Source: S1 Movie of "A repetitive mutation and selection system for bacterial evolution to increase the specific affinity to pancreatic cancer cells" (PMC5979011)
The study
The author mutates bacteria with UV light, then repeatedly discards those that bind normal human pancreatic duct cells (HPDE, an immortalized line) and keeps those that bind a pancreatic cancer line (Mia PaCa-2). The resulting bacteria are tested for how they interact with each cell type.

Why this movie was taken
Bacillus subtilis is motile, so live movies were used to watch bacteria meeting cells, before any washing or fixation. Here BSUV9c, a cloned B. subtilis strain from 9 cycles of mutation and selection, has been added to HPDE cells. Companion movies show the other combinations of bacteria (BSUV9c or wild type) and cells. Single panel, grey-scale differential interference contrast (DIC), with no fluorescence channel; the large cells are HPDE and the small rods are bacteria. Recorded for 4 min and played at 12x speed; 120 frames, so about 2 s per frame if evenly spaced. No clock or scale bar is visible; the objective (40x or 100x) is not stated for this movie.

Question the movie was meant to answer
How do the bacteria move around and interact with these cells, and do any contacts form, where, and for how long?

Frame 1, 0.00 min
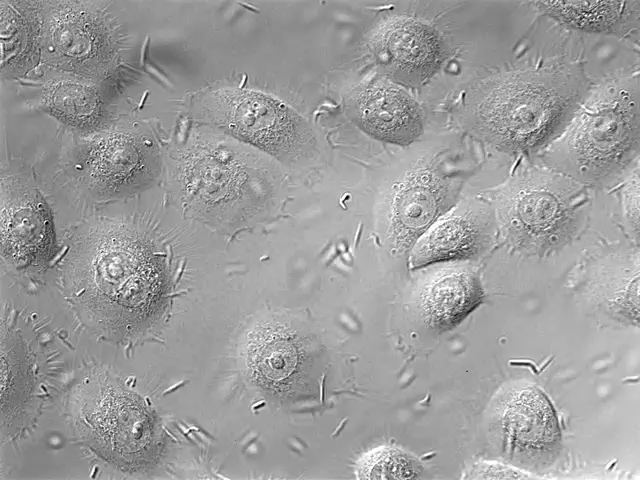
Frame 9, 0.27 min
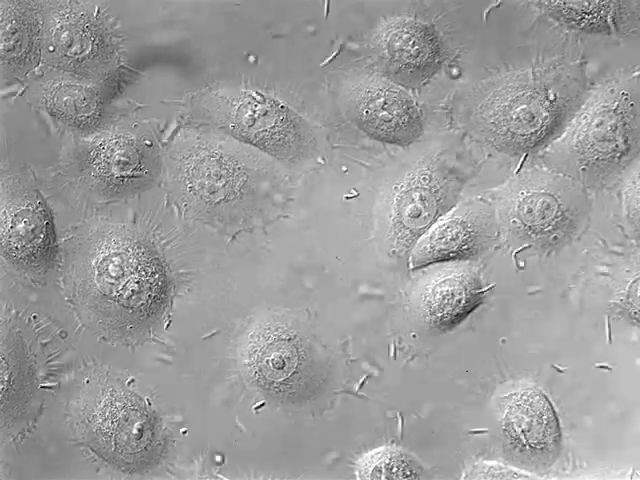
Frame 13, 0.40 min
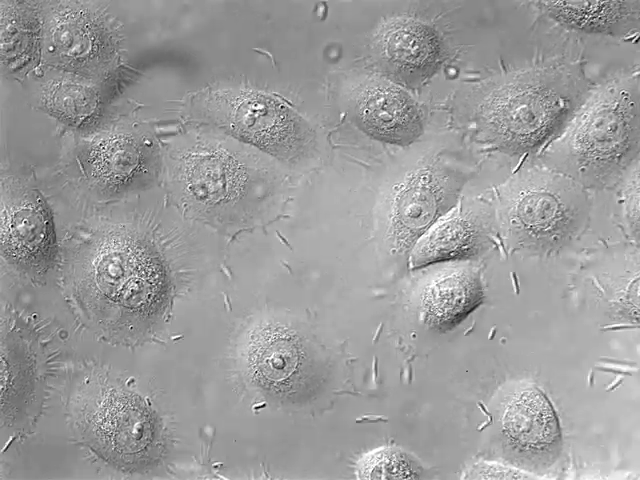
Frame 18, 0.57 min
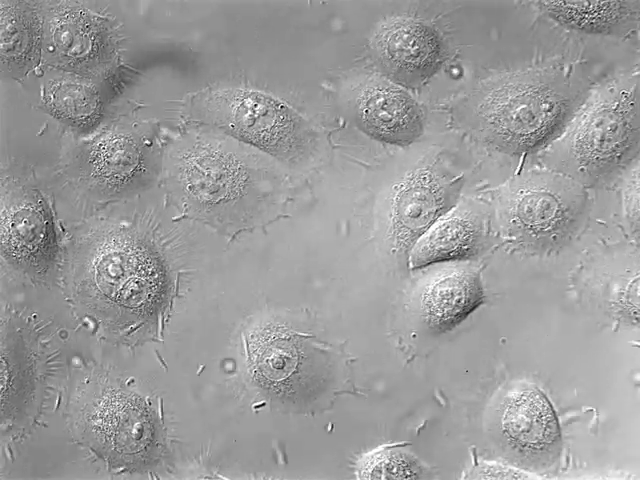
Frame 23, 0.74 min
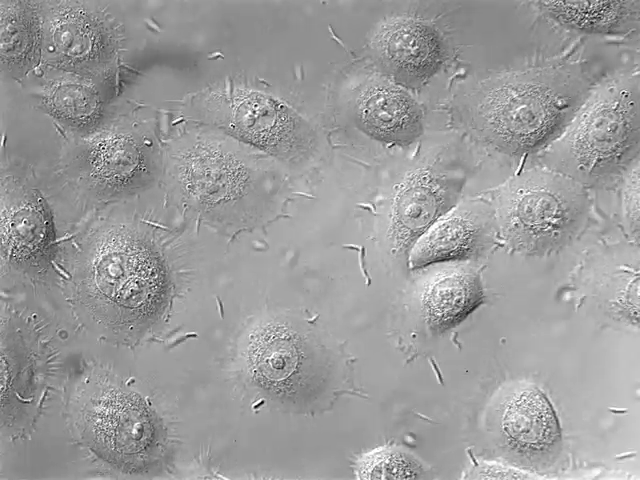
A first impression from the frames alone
A held bacterium keeps discrete poses for many seconds, then flips, including one end-on pose. Seen: this rod, or its unseen replacements, keeps one site for the whole movie. It stays steep to about 1.1 min, is mostly flat to about 1.9 min, swings through oblique, opposite and flat poses from 2.3 to 2.6 min, is steep again from about 3.2 to 3.8 min, then goes flat, end-on and to the opposite tilt from 3.93 to 4.00 min. The end-on pose means the body can leave the plane, which favours a hold near one pole. Known: a cell tethered by a rotating flagellum usually spins continuously. Inference: long dwells broken by sudden flips suggest a polar hold with a second weak contact that re-forms, or flagella that work intermittently. The dwell-and-flip pattern is not predicted by simple bound or unbound states.

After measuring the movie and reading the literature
A held bacterium pauses, swings, and pauses again
One bacterium, held at or near one end beside human cells, kept roughly one direction for about 30 to 70 seconds at a time in four spells and changed direction in short swings; what stops and starts the turning was not tested.

Bacillus subtilis BSUV9c swims freely over the HPDE culture, but one rod stays at the gap between two cells for all 120 frames. What causes its behaviour is untested: flagella and bonds are invisible, and there is no fast imaging or motor mutant here.

What is seen is solid for this one rod. Its imaged length is steady at 25.0 px in 96 clean frames, and all its directions share one body point, about 6 px inside the imaged held end. Pivot averages in four dwells agree within about 1.6 px. It is very probably one bacterium held at or near one pole; blur prevents a finer statement.

In 4 of 4 dwells, of about 68, 52, 48 and 30 s, the median step is 2.0-6.6 degrees, against 22-50 in three changeover intervals. Several changeovers are swings through intermediate angles: frames 36-46 trace nearly a full turn. An end-on pose is seen at frame 119. However, the angular spread is flat in only 1 of 4 dwells and grows in the other three, so "locked" is too strong for those. Directions differ between dwells, so a fixed set of poses is not shown. Shortening over the upper cell occurs in only 2 of 4 tracked frames, weak support for that cell as an obstacle.

Aliased spinning is unlikely: restless held rods at the same sampling change by a median of about 20-58 degrees per frame. Codec refreshes, drift and common flow do not explain the changes, and swimmers show no significant association (P = 0.14).

A clear repeat exists in 1 of 5 other movies, at 1 of 8 hand-picked S2 sites. Two further S2 rods are partial cases, one of them away from cells, so an animal cell may not be needed. Against generality, another S2 edge rod wobbles without long dwells, the second held rod in S1 and one in S5 merely creep, and three wild-type rods in S3 and S4 are restless. No strain or cell-type comparison is possible.

The favoured account, a flexible polar hold with temporary extra restraint, is an inference at about 50%; intermittent thrust remains a strong rival at about 30%.

The source paper reports leading-pole attachment lasting over 4 min in many cases, and Fig 5, Fig 6 and S3 Fig give counts, a cartoon and durations, not angles. The nearest paper opened, PMC11552363, reports P. aeruginosa on mammalian cells that keep orientation or rotate while tethered. What is left as new is the alternation within one attachment, from one tracked rod and one clear repeat: a new case of a known kind.

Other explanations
1. Intermittent motor or thrust without a second bond, about 30%. For: restless held rods in S2, S3 and S4; tethered Pseudomonas stop rotating; creep in 3 of 4 dwells. Against: the flat spread of dwell 1 needs some restraint. Not separable from the favoured account here.
2. Collisions with swimmers trigger changes, about 8%. For: changeover frames have nearby swimmer pixels slightly more often, 37% against 26%. Against: P = 0.14, and many swimmers pass without effect (frames 51-55). The test is small (19 changeover frames).
3. Successive different rods, about 5%. Against: same length and pivot, no empty frame. A swap at frames 72-73 or 119 is not strictly excluded.
4. Continuous fast rotation aliased by 2 s sampling, about 4%. Against: small steps over 15-34 frames in four dwells and a sharp image; restless held rods under the same sampling show median steps of about 20-58 deg. The control is imperfect: one of these rods lies at the image edge, one interval has only 3 usable steps, and rotation inside changeovers cannot be excluded.
5. Fluid flow, about 3%. Another held rod stays at about 95-100 deg from frame 81 while the target swings. One comparison rod only.

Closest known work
Nearest: PMC11552363 (opened in passages). P. aeruginosa on mammalian lung cells: some adhere with little orientation change, others rotate while tethered. Left as new: one Bacillus rod that alternates between kept direction and swings within one attachment, 4 dwells measured. I did not read that paper end to end, so alternation there is not excluded.
PMC6855561 (opened in passages): antibody-tethered P. aeruginosa stop rotating on a surface and lie along it; polar flagellum, no animal cell.
PMC5491521 (opened in passages): adhering cocci held by tethers that detach and re-attach; nanometre motion, motile strains excluded.
PMC3963450 (opened in passages): tethering B. subtilis flagella triggers DegU signalling; no pose analysis in the passages read.
Work on pivoting of E. coli by patchy adhesion is recalled only; the id tried was not available.

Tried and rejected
Aliased spinning: unlikely. Replacement by another rod: unlikely, not excluded. Codec refresh and drift: not the cause. Swimmer collisions: no significant association in a small test. Flow: not supported by one comparison rod. Preferred discrete poses: not supported. Upper cell as obstacle: only 2 of 4 frames shortened. Sub-polar rather than polar hold: my first reading, withdrawn because blur and rod width could account for part of the 6 px offset.
Method failures: the occupancy map was saturated by cell texture, so sites were picked by eye. Ray scores are contaminated by static cell edges; the S2 median step of 0 and SD of 6.4 for the edge rod are not used as evidence, and that case rests on the montage. The S5 ray plot missed the static rod. Ray mean and SD for frames 76-95 cross 0/360 deg and were not used. No pixel scale, so no diffusion estimate.

